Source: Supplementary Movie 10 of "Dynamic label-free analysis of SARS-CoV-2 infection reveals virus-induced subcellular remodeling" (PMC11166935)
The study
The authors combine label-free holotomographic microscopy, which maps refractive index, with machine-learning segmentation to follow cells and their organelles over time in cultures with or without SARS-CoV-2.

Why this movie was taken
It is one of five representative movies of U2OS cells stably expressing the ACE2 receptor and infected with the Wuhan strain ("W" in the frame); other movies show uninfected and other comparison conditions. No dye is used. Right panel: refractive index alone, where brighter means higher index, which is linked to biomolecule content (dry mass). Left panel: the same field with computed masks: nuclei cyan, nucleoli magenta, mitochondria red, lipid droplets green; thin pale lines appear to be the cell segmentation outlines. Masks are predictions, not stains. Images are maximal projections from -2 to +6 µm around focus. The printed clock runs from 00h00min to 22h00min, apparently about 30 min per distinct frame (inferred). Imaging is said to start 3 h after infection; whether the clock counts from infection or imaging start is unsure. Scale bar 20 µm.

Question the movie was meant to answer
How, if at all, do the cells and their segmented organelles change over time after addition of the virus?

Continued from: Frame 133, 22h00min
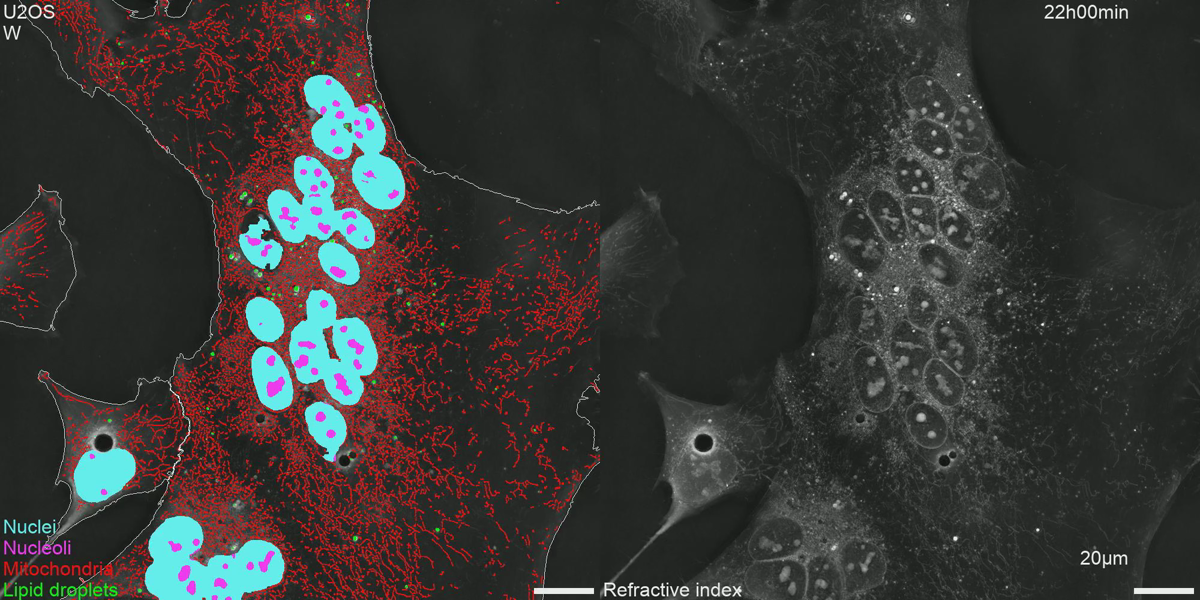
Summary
U2OS cells crawl by extending actin-driven lamellae and releasing their rears, and their organelles follow cell shape. Through the first 11 h or so, contacts were made and broken, nuclei were squeezed and recovered (03h30–04h30), and an apparent fusion proved to be overlap (09h30–10h30). One cell completed mitosis, and its daughters separated (09h30–11h30); another probably divided at about 04h00.

From about 12h00 the behaviour changed. First, pairs of nuclei came to share one cytoplasm at right and at top. By 14h00 four nuclei lined up in one smooth band beside a three-nucleus body. By 15h00 about eight nuclei shared one outline, by 18h00 about twelve, and by 22h00 seventeen, with another multinucleate body at the bottom edge. Nuclei moved inward through the shared cytoplasm into a compact column while thin lobes spread outward. Their rims stayed distinct, so cells fused but nuclei did not. In other work, spike meeting ACE2 between U2OS cells drives such stepwise fusion and central clumping of nuclei (PMC8104966). That probably happened here, but neither protein was imaged.

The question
The movie answers partly. The clearest change is from separate, single-nucleated cells (00h00, 03h30, 08h30) to fusing cells (14h00) and a large syncytium (22h00). Nuclei cluster but keep their rims and nucleoli. Lipid droplets increase: roughly 20–35 are mapped in most frames up to 15h00, about 50 by 16h30, and 65–77 from 20h00, mostly near nuclei. Per nuclear area this is about a doubling; individual droplets do not grow. Infection raises droplet content in other cells (PMC7773323). Mitochondria concentrate around the nuclei and look shorter there, but mean segmented length across the field barely changes and threads persist in thin lobes, so fragmentation is not established. In one uninfected movie of the same cells, the frames sampled show no such syncytium, and droplets per nuclear area did not rise. This supports a viral cause, but cells enter and leave the field, masks fail in dense cells and there is no viral marker here, so it remains an inference.

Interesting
First, contacts were reversible for hours before fusion began, then boundaries vanished in quick succession. Surface spike may need to reach a threshold. The timing is fairly clear, the cause uncertain; live spike labelling and fusion-blocking antibody could test it.

Second, nuclei formed a row (14h00), a rosette (18h00), an open ring (19h30), then a compact column (22h00). Pooled centrosomes and dynein may pull them together. I am confident of the gathering, not of the motor; centrosome labelling, dynein inhibition and, separately, myosin inhibition would help distinguish transport from contraction.

Third, droplets rose after fusion had begun and collected near the clustered nuclei. Lipid may accumulate as infection advances, or fusion itself may gather and add droplets from recruited cells. Confidence in the rise is moderate, since it rests on predicted masks in one field, though bright-spot counts in the refractive index agree. A lipid dye, a viral marker, and cells fused by another fusogen without virus could separate these possibilities.

